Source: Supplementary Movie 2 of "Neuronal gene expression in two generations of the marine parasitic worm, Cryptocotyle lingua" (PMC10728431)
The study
The authors compare neuronal gene expression in two life-cycle stages of a trematode, the redia (living inside the periwinkle snail) and the cercaria (the free-swimming, tailed larva that seeks a fish host), and use video tracking to describe cercaria behaviour.

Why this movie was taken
It is an example recording of spontaneous cercaria behaviour, with no stimulus applied. By the methods, one untreated cercaria, about four hours after leaving a naturally infected snail, is placed in a round agarose arena (10 mm across, 1 mm high) in artificial sea water at 15 °C. After 1 min in the dark it is filmed for 5 min without visible light, under infrared (850 nm) LEDs, with a monochrome camera at 30 frames/s. Single greyscale panel; no fluorescent marker. Frames were inverted before tracking; whether this file is inverted is not stated. No clock or scale bar; the part of the recording shown and playback speed are not stated, and many frames are repeats.

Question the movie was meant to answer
How does a single cercaria move when left undisturbed: when, how fast and along what path?

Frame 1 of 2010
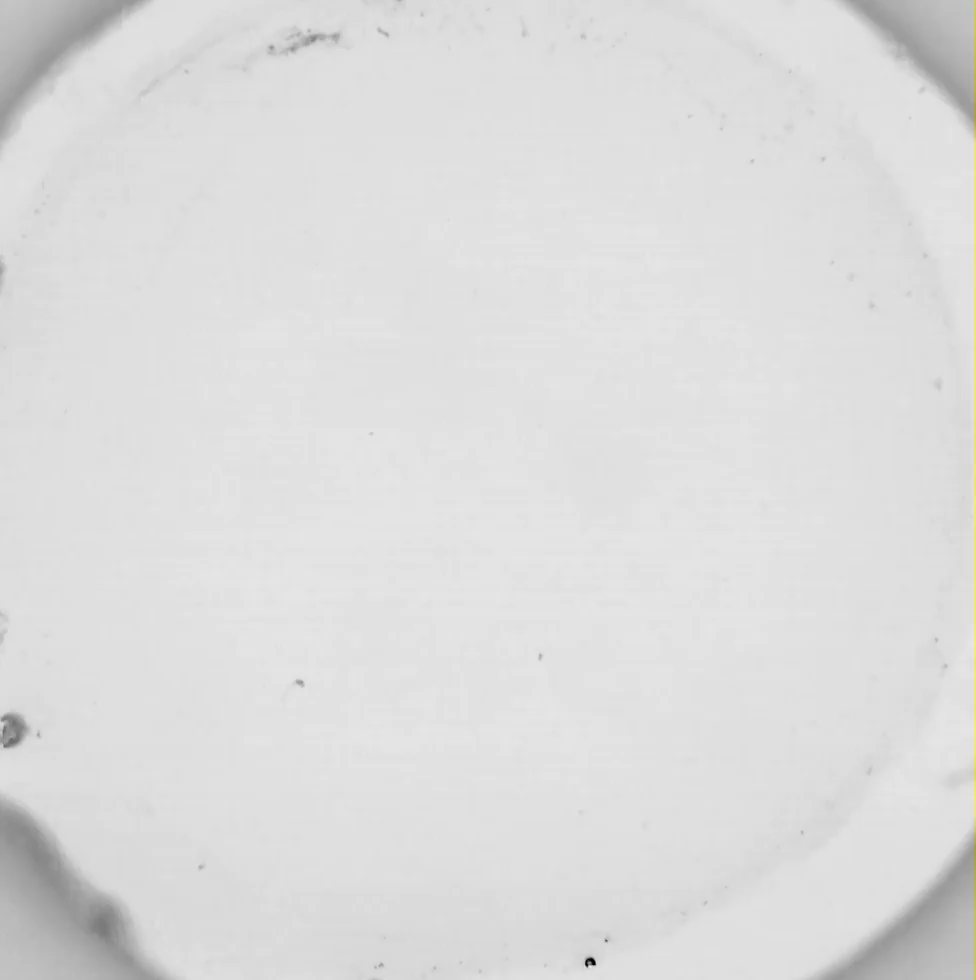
The animal here is a single *Cryptocotyle lingua* cercaria, a larva that does not feed and must reach and penetrate a fish on the energy stored before it left the snail. Its small body carries a paired brain, eyespots, sensory endings and penetration glands, and a muscular, finned tail drives it. In cercariae of this type, contractions alternating along the two sides of the tail produce rapid beating, typically in short bursts separated by rests in which the larva drifts or sinks. This rationing probably stretches a limited glycogen store over the hours available for finding a host. With no visible light, host or drug, the recording probes the nervous system's own timing of bursts and rests, and the path they produce. The 1 mm depth allows little sinking, and the wall will limit long runs.

The larva's state cannot yet be settled. The best candidate is a small dark body in the lower-left part of the arena with a faint curved extension beside it, which could be a thin tail. At roughly 10 µm per pixel, if the arena nearly fills the view, its size is plausible. Other specks compete with it, and one frame cannot separate a resting larva from debris; displacement or tail beating would.

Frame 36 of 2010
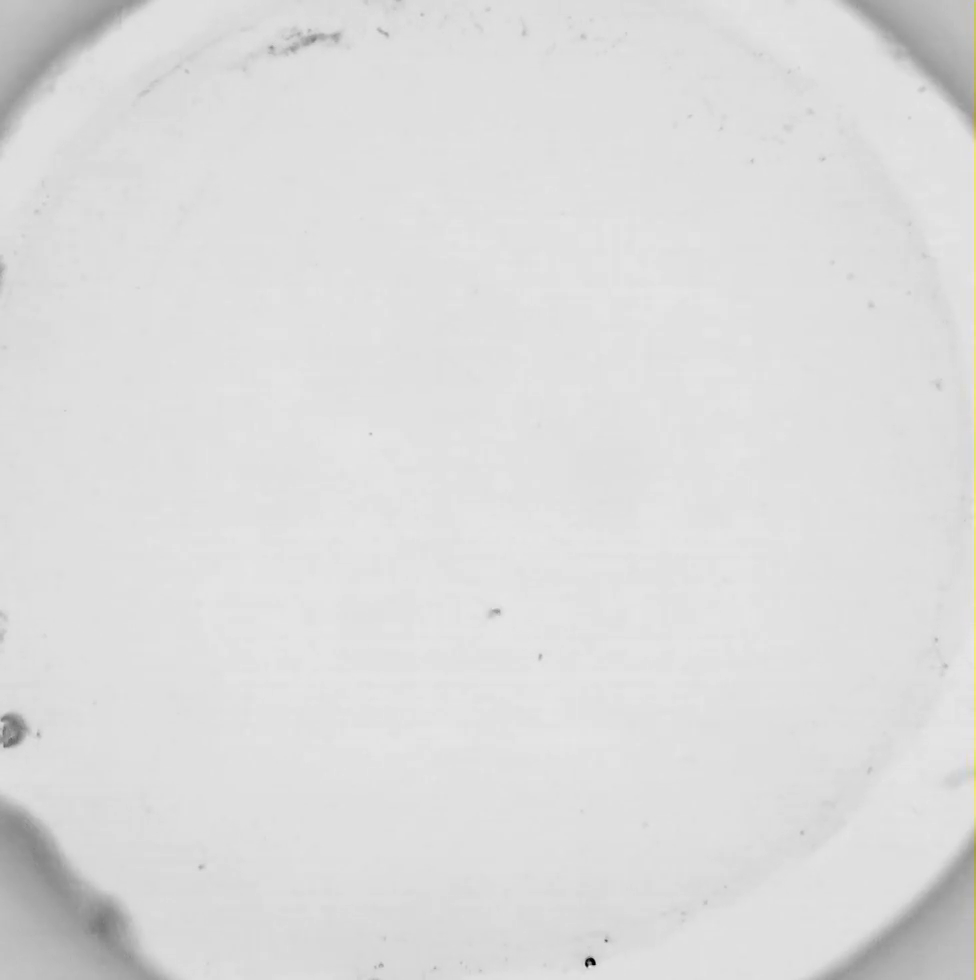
The cercaria leaves a rest and begins a swimming burst, which confirms that the candidate in the earlier note is the larva. It holds its place until about frame 7 with the thin tail visible, shifts slightly by frame 13, then turns and heads toward the arena centre, covering about 2 mm by frame 36 if the earlier scale holds. Neighbouring specks stay put, so the larva is propelling itself rather than being carried by flow.

The tail outline shortens and smears against the body as it travels, consistent with rapid beating, but these frames cannot resolve individual strokes. Spacing between positions is uneven, though repeated frames could contribute, so speed cannot be read reliably.

With no deliberate stimulus, the start probably reflects an internally generated switch: central neurons activating motor circuits that contract the two sides of the tail alternately. An undetected cue, such as a slight vibration, remains possible.

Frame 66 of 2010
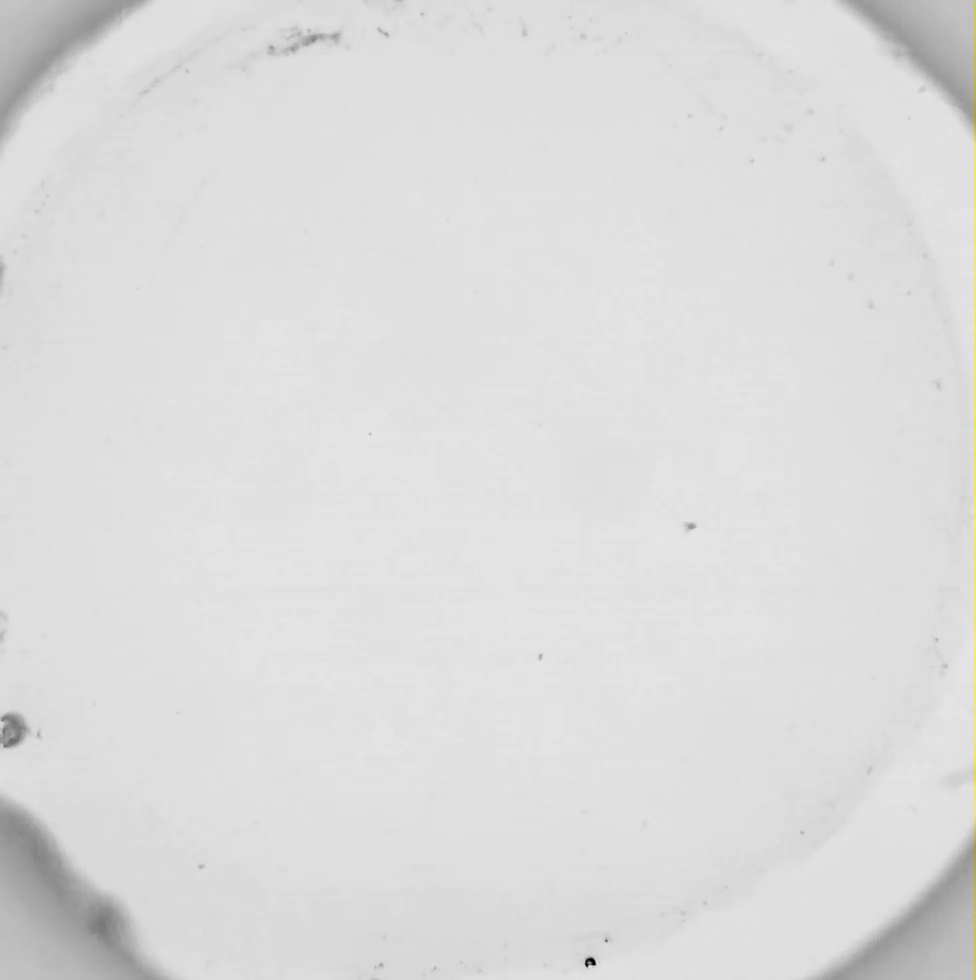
The cercaria sustains its swimming burst, so the motor circuits that ended the rest are still driving the tail. It crosses the middle of the arena toward the opposite side, adding a little over 2 mm on the earlier scale without a stop. Its pace is steady, about 0.3 to 0.4 mm in every four frames throughout, so the long step seen between frames 51 and 56 is an effect of repeated frames and not a surge of thrust. A steady advance is what a regular, uninterrupted tail rhythm should give.

The path is nearly straight with gentle bends: the larva veers more steeply around frames 49 to 57, then flattens out and curves slightly back by frame 66. Small differences in tail stroke or body flexion between the two sides probably cause these bends, though a slow spiral seen from above would look similar. The body stays compact, often with a faint smear behind it and to one side, suggesting that the body leads and the beating tail follows; individual strokes remain unresolved.

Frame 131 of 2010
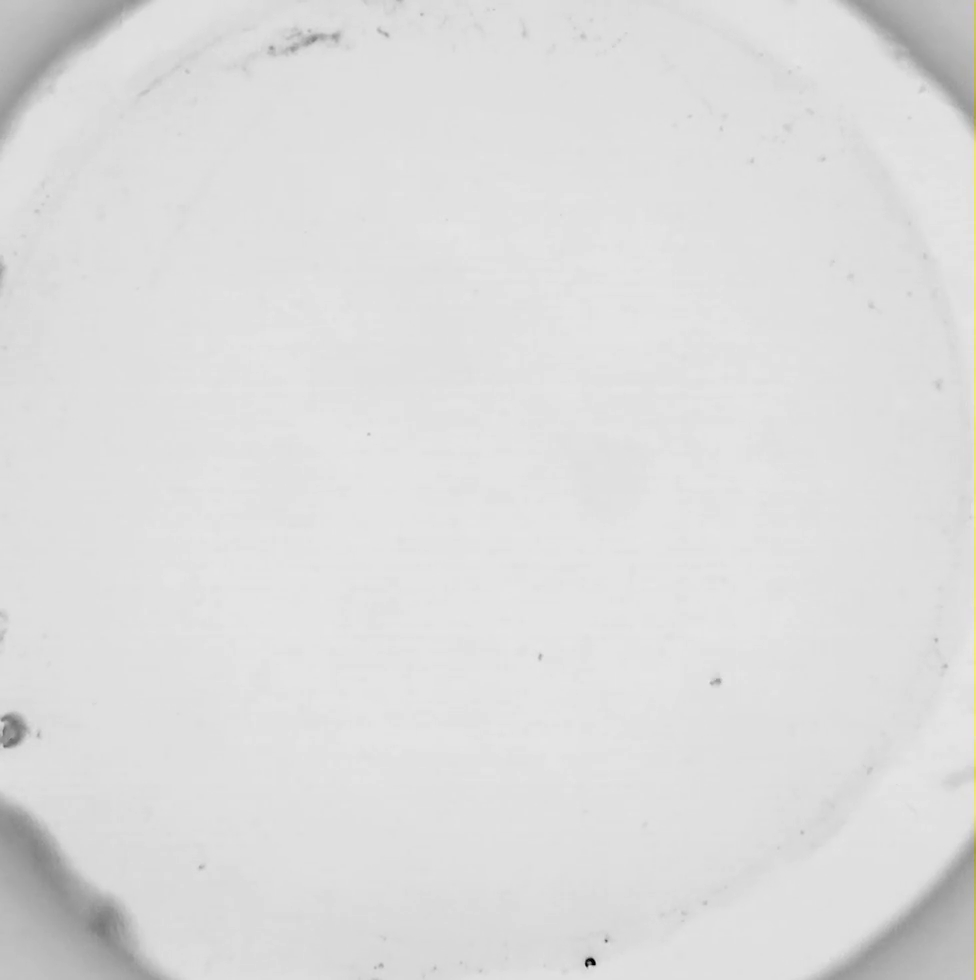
The cercaria swings from its outward run into a near-reversal, with a very brief halt at the start of the turn. It continues outward by about 0.8 mm to frame 77, then slows and hardly moves between frames 81 and 85, when its tail shows as a faint extended line much like the one in the opening rest. It then wanders outward at about half its earlier pace until about frame 101, curls back, and from frame 105 swims at full pace, about 0.35 mm per four frames, on a new course it still holds at frame 131. The slowing, the extended tail and the change of course together suggest that the tail rhythm lapsed for a moment and restarted with a different heading. Vertical movement could contribute to the slow stretch.

The larva turns roughly 1.5 mm short of the visible wall, so contact is unlikely to be the trigger, and without visible light its eyespots probably had little to steer by. An internally generated asymmetry in tail beating or body bending is more likely; such turns would spread its search over new water.

On the straight runs before and after the turn, the tail smear falls behind the body, swept to either side. The body therefore probably leads, unlike schistosome cercariae, which swim mostly tail-first (PMC2632657).

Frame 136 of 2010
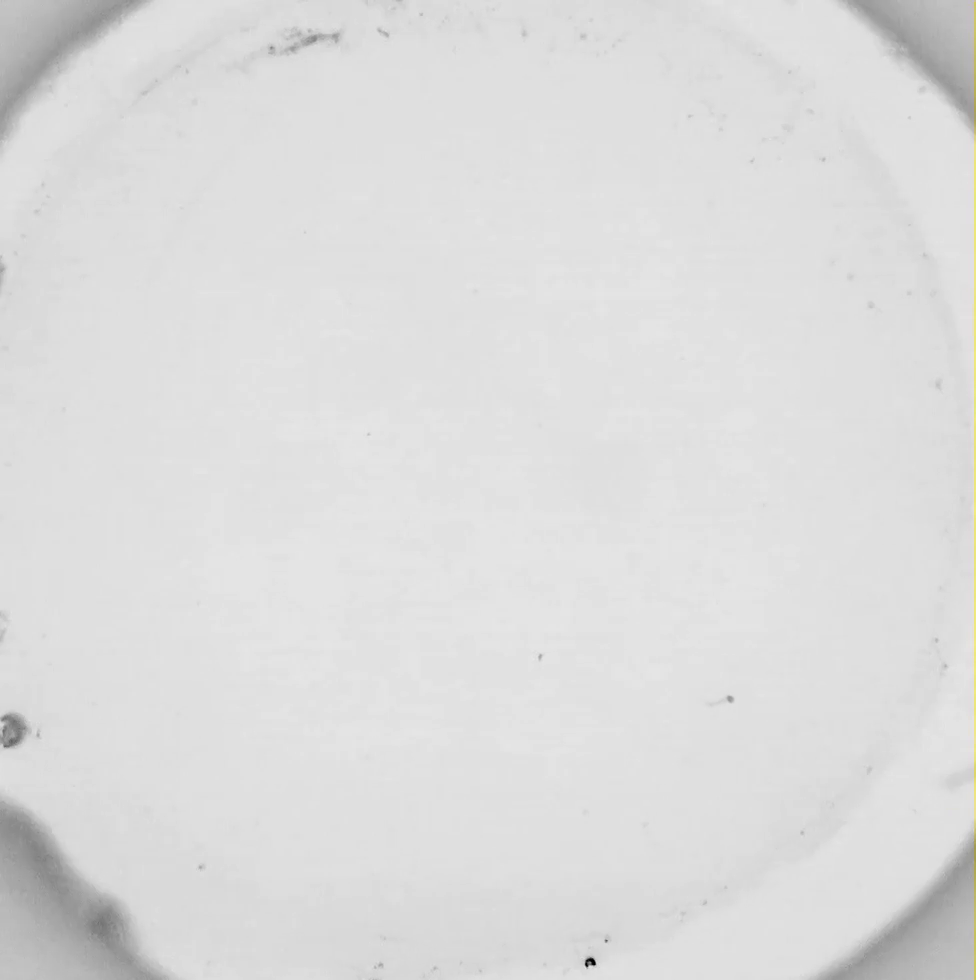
The cercaria appears to end its swimming burst and enter a rest: it moves about 0.2 mm between frames 131 and 132, only about 0.04 mm more by frame 135, and not measurably by frame 136. At this size, water drag stops a larva almost as soon as thrust ceases, so an abrupt halt is what a switched-off tail motor should produce. The tail supports this. It was a smear against the body and now lies out as a thin line, much as in the opening rest, so its muscles have probably stopped their rapid alternating contractions.

The larva halts in open water, so the wall did not stop it; its central circuits probably ended the motor drive themselves, saving glycogen. Repeated frames may make the pause look longer than it is, so later frames must confirm a true rest. The tail lies well to one side of the last movement, probably because the beat ended with the tail swept out sideways.

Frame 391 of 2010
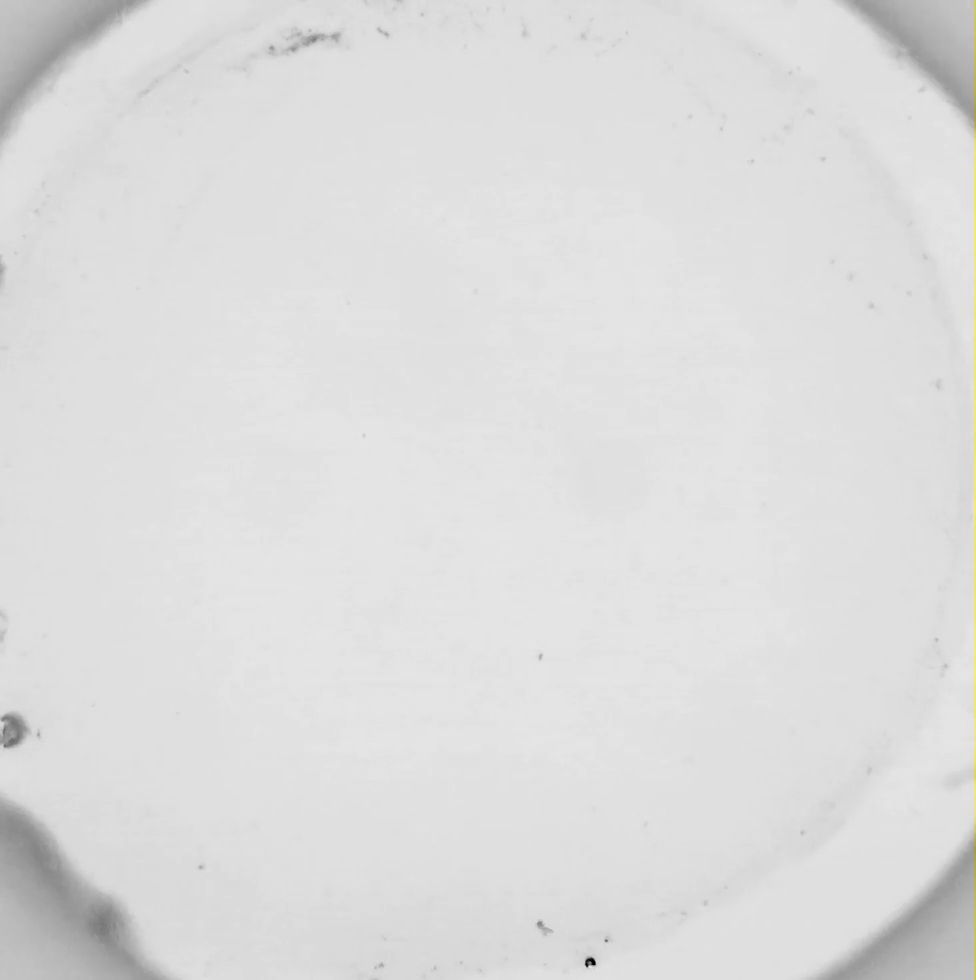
The cercaria stays at rest until at least frame 313, confirming that the halt was a true pause, and then starts a second swimming burst. Early in the rest its body creeps about 0.05 mm toward its tail side, and from about frame 217 it is fixed in place. A small floating speck nearer the arena centre creeps slowly and steadily all the while, so water drift alone does not explain a shift that ends so sharply. The larva was probably sinking and then settled on the arena floor. Its tail straightens and stays extended, consistent with little or no rhythmic drive to its muscles.

On restarting, the larva runs about 2.2 mm toward the wall by frame 349, again with no deliberate stimulus, which strengthens the case for an internally generated switch. It turns aside within about half a millimetre of the debris-lined edge, and from about frame 365 it makes short steps in changing directions within a patch a few tenths of a millimetre across. Its tail changes position throughout, so the motor is still running but gains little ground. Contact with the wall or floor near the edge is a likely cause, although contact itself is not visible, and repeated spontaneous turning would look similar. The bent tail at frame 391 therefore belongs to active swimming.

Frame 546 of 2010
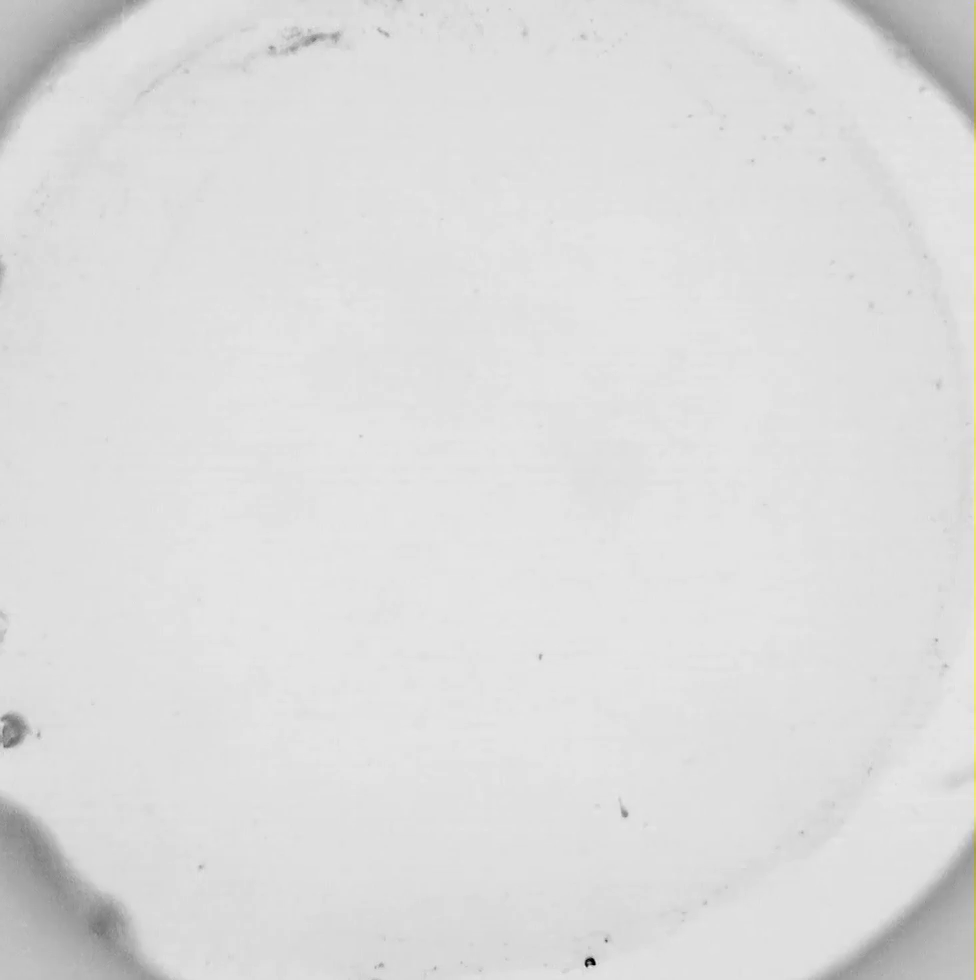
The cercaria leaves the wall region, ends its second burst and settles into another rest. It works back and forth in the same small patch near the edge until about frame 405, then runs about 1 mm into open water by frame 417 and stops by about frame 425. The turn away follows some 40 frames of swimming without net progress, so contact near the edge may have prompted it, but a spontaneous turn is not excluded. On the way out the body leads and the tail trails clearly behind it. Two bursts ending in open water strengthen the case that its motor circuits stop themselves.

The tail straightens as the larva stops, so rhythmic beating has probably ended. Its visible length then falls by nearly half, mostly by frame 494, while the body creeps about 0.07 mm; both changes end at about frame 510. That coincidence suggests a larva that sinks and turns in the water until it settles on the floor. Meanwhile the body outline becomes longer. A rigid, straight larva tilting head-down would shorten at both ends, so either a larva bent between body and tail is rotating, or the body is relaxing and lengthening; slow contraction of the tail's longitudinal muscle could add to the shortening.

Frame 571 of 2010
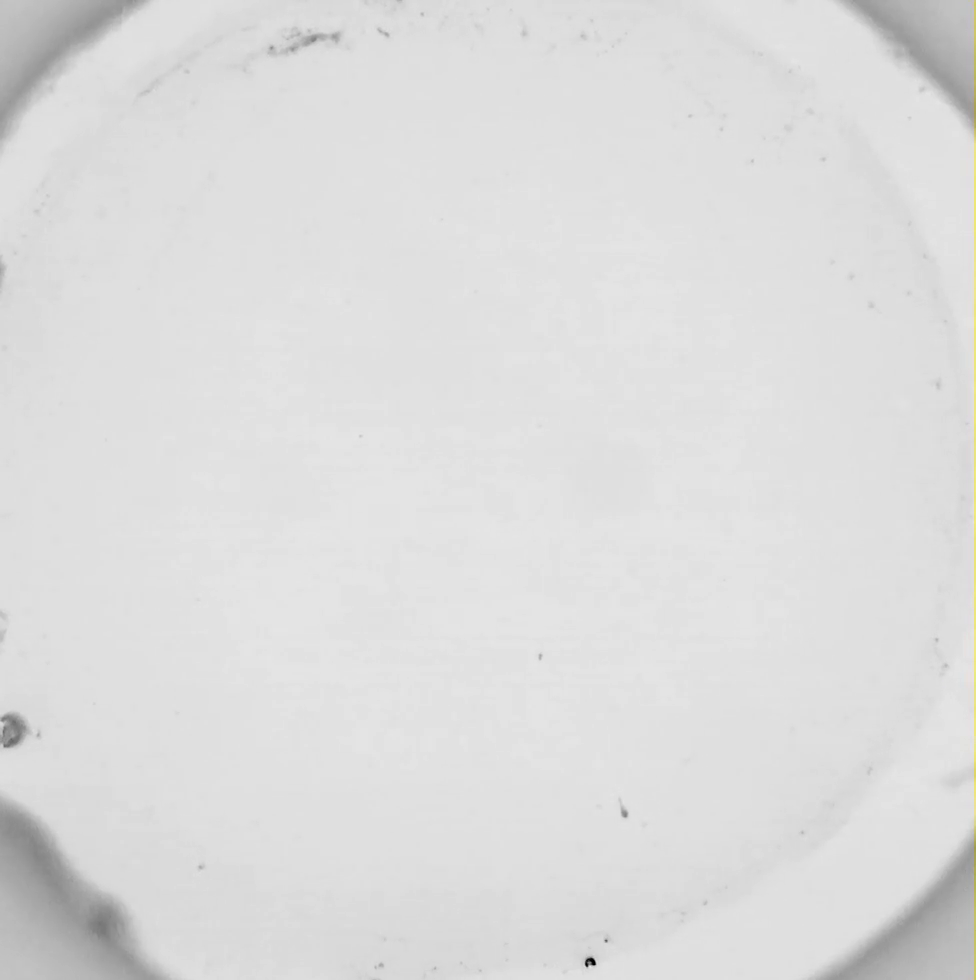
The cercaria stays at rest through frame 571. Its body does not measurably move, and its tail keeps the shortened, nearly straight outline it had at frame 546, so there is no sign that the motor circuits are driving the tail again. The fall in visible tail length seen earlier in this rest has levelled off. That fits a larva that has turned to a steady angle with its body touching the arena floor, but a tail muscle holding a steady shortening would look the same from above.

Since about frame 510 the larva has been fixed in place, while a faint speck close to it still creeps slowly past. A freely suspended larva would probably be carried by the same slow flow, so this favours a larva supported by the floor. Repeated frames could stretch the apparent pause, so its true duration cannot be read here.

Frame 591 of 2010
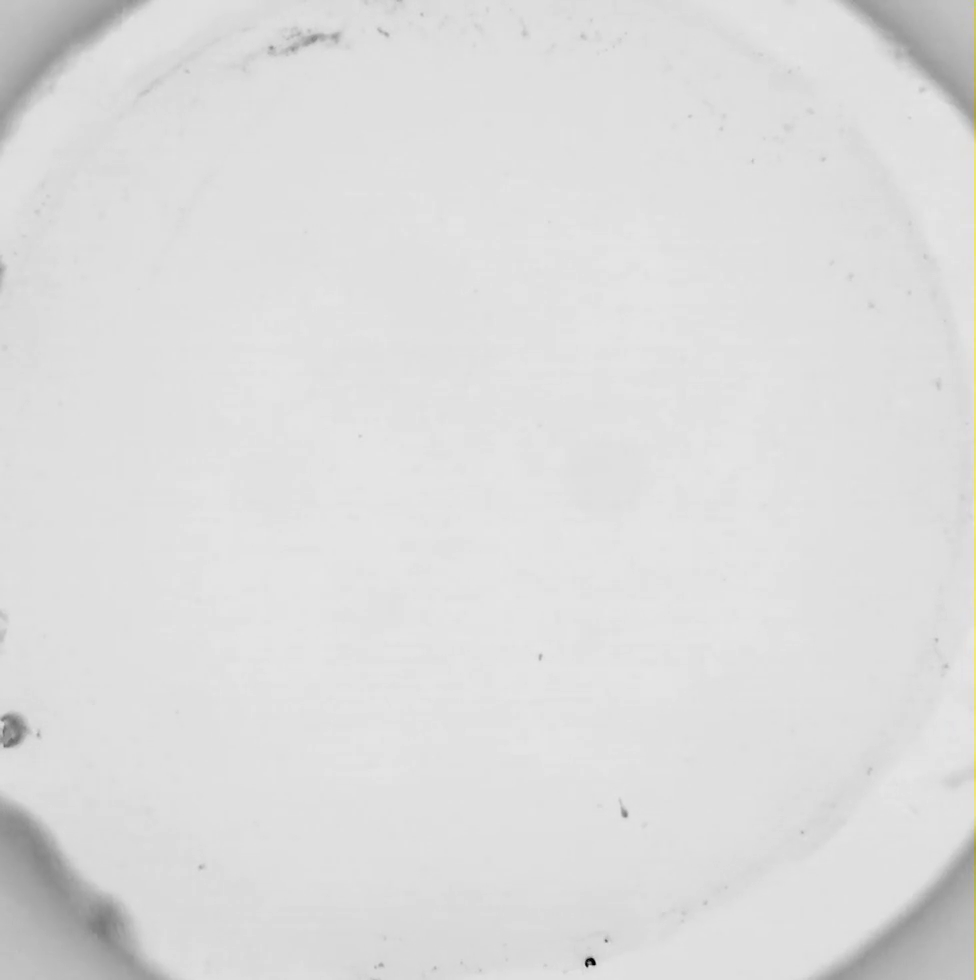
The cercaria remains at rest through frame 591, with no sign of a new swimming burst. Its body holds its place and the tail keeps the same short, nearly straight outline in every sampled frame, so its motor circuits are probably still not driving the tail in rhythm. The steady outline extends the plateau reported at frame 571, but it still cannot separate a larva that has tilted and settled from one holding its tail slightly contracted.

This rest has now lasted about 150 frames since the larva stopped by frame 443, approaching the 170 or so of the previous one. Rests therefore take up more of the record than bursts so far, as expected of a larva rationing a fixed energy store, although repeated frames prevent converting these counts into reliable durations.

